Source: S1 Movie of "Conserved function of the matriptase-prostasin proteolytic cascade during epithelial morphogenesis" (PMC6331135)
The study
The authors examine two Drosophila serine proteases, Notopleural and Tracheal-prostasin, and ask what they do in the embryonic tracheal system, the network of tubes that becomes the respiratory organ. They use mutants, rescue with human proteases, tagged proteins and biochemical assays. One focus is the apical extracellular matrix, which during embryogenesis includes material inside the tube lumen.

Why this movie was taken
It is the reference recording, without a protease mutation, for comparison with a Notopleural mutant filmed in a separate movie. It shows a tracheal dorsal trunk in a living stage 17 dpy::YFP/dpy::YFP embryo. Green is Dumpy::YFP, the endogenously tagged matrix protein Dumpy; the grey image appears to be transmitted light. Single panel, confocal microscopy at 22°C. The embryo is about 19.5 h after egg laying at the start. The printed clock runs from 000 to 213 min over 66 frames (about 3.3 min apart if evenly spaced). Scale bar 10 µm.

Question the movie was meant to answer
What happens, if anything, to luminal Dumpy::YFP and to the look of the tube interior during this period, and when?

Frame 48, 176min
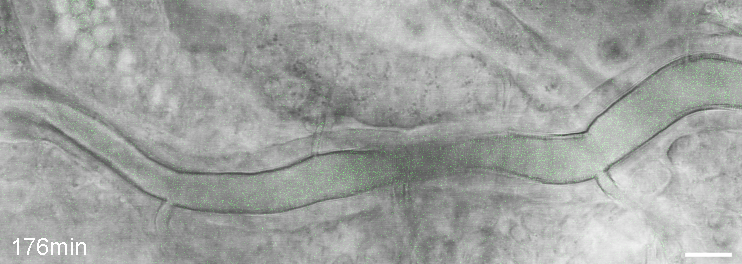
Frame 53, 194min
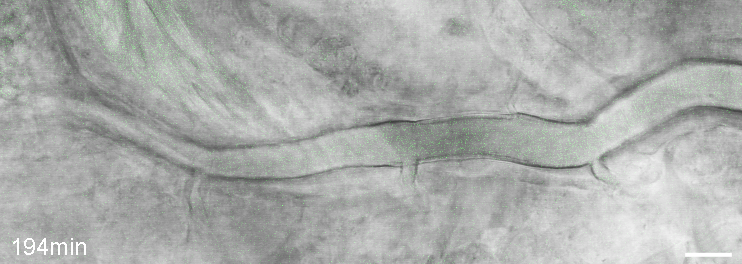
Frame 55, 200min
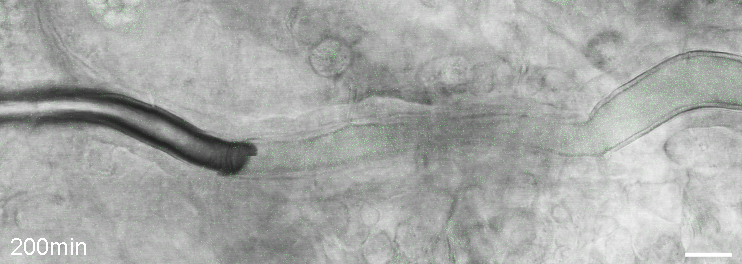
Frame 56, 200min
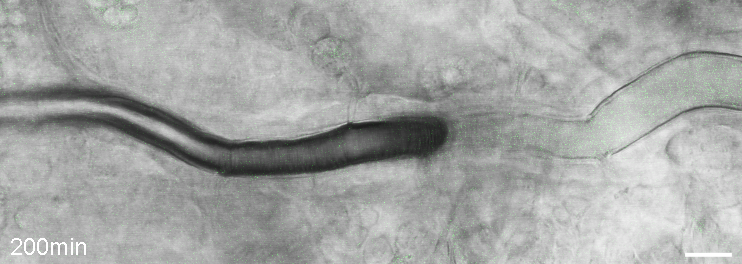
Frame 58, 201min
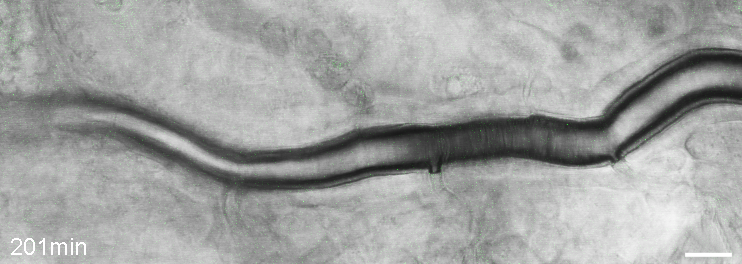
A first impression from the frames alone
The trunk segment shortens axially by about a tenth before and around gas entry. In the contact sheets, the distance from the branch nearest the first-filled end to the branch at the bend falls from about 95 µm at 176 min to about 91 at 185, 88 at 194 and 84 at 204, and stays short at 213 (by-eye estimates). The two sub-intervals, split at the central branch, shorten by similar fractions. The bend hardly moves while the other branches slide toward it. The change starts around 180 min, before gas at 200, and persists, unlike the brief posture shifts at 140-161 min. Tilt alone would need nearly 30 degrees, which should defocus much of a 90 µm stretch. The earlier notes treated movement as transient and missed this drift. Body-wall muscles are reported to be needed for gas filling, so a sustained contraction might load the tube or its liquid just before the switch. That link is inference; out-of-plane waviness is the main alternative.

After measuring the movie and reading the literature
Fly airway looks shorter before air enters
In one filmed fly embryo (1 of 1 that filled with air), a stretch of the main airway became about 12% shorter in the flat image during the 20 minutes before air arrived and stayed that way, but whether it truly shortened or bent out of the picture plane could not be tested.

In the one embryo filmed through air filling, the dorsal trunk became shorter in projection before gas arrived. Two things must be said first. The movie is a single plane, so true length cannot be measured. And my test of whether the surrounding body shortened as well failed its control: 9 of 24 control intervals gave apparent tissue compression as strong as -1.5%, so an agreement seen earlier carries no weight.

What is seen is firm. The distance from the left ventral branch to the bend branch is flat at 93.9 µm (SD 0.5) from 88 to 176 min. It falls from about 180 min to 86.5 µm at 194 min, and stays at 82.4 µm (SD 0.6) from 204 to 213 min, a loss of 12%. All six branch pairs, which overlap, shorten by 10-14% over about two metameres. A dorsal pair that can be followed through the switch is already fully shortened at 197 min, one frame before gas is seen, and recovers slightly afterwards. Gas therefore did not cause it. Short posture shifts at 140-161 min did not change the middle-to-bend distance.

The first reader missed that the same stretch had lengthened by about 9% during the first 88 min, as Dumpy::YFP was lost. The end length is only about 5% below the start.

The cause is open. A held shortening of the body segments is my best guess, at about 45%. Out-of-plane bowing is a serious rival, at about 30%: at 197-200 min the middle of the stretch is blurred while its ends are sharp, although by 210-213 min the tube is resolved from end to end and still short. A change in the tube itself remains possible, at about 20%. Lumen width did not rise, and taenidial spacing could not be read before gas.

One Np mutant embryo, in which Dumpy stays and gas does not enter, shows neither length change in the one interval measured. That is suggestive, but it is one embryo of each kind.

The source paper's text passages and the figures viewed report no length over time. The nearest paper, PMC4736026, describes gas filling after an unremarkable contraction and argues that contraction is not needed, though muscle tension might be. The first reader's mechanical link is untested and partly disfavoured by that work.

Verdict: a confirmed change of projected length with good timing, an undecided cause, and no replicate. Z-stacks of several embryos, with and without muscle paralysis, would settle it.

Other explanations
1. Tilt or out-of-plane bowing (about 30%). For: single plane; at 197 and 200 min the middle of the stretch is blurred while both ends are sharp, as a bow would give; the left part changes focus and narrows at 194 min; L-M and M-B change unequally. Against: uniform tilt needs about 29 degrees, or about 45 µm of depth, and a simple bow about 19 µm (inference); yet walls and branches are resolved from L to B at 210-213 min while the length stays short; U2-U3 across the bend shortens too; posture shifts at 140-161 min did not shorten M-B.

2. Tube-autonomous shortening, e.g. elastic change of the maturing wall (about 20%). For: follows matrix clearance and adjoins gas entry; absent in the one Np mutant. Against: width does not rise to compensate; branches tether the trunk. The tissue test that would separate this from body shortening failed.

3. Gas entry pulls the tube shorter (under 3%). Against: complete by 197 min in the U1-kink pair, before gas is seen.

4. Reading or display artefact (under 3%). Against: 6 of 6 pairs agree, plateau SD 0.5%, scale bar constant.

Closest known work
PMC4736026 (opened) is the nearest. Same: filmed wild-type embryos gas-fill after a body contraction, bending the anterior region, 'not distinct from previous contractions'. It argues contraction is not needed, since imac mutants without coordinated peristalsis still fill, though muscle tension might matter. Left as new: a measured, sustained 12% fall in projected trunk length over the 20 min before gas, in one embryo.

PMC10597583 (opened, keyword passages). Same: Np, Pio and Dumpy balance axial forces on the tube. Different: stage 16 elongation; no late lengthening then shortening in the passages read.

PMC10564452 (abstract only): late airway maturation and tube size; this event is not in the abstract.

Crisp et al. 2011 is known here only as cited in PMC4736026.

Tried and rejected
Tissue co-strain: looked supportive with one mask but failed against a null of 24 control intervals, so it is dropped as evidence. Estimates below the tube scattered from -7% to +4% over 176-197 min. Whole-field affine fit: included the tube, so not independent. Tissue strain during the early lengthening: unreadable. Taenidial spacing as a ruler: clear peaks (1.22-1.26 µm) only in gas-filled frames 62-64. Lumen width after gas entry: not comparable, walls refract.

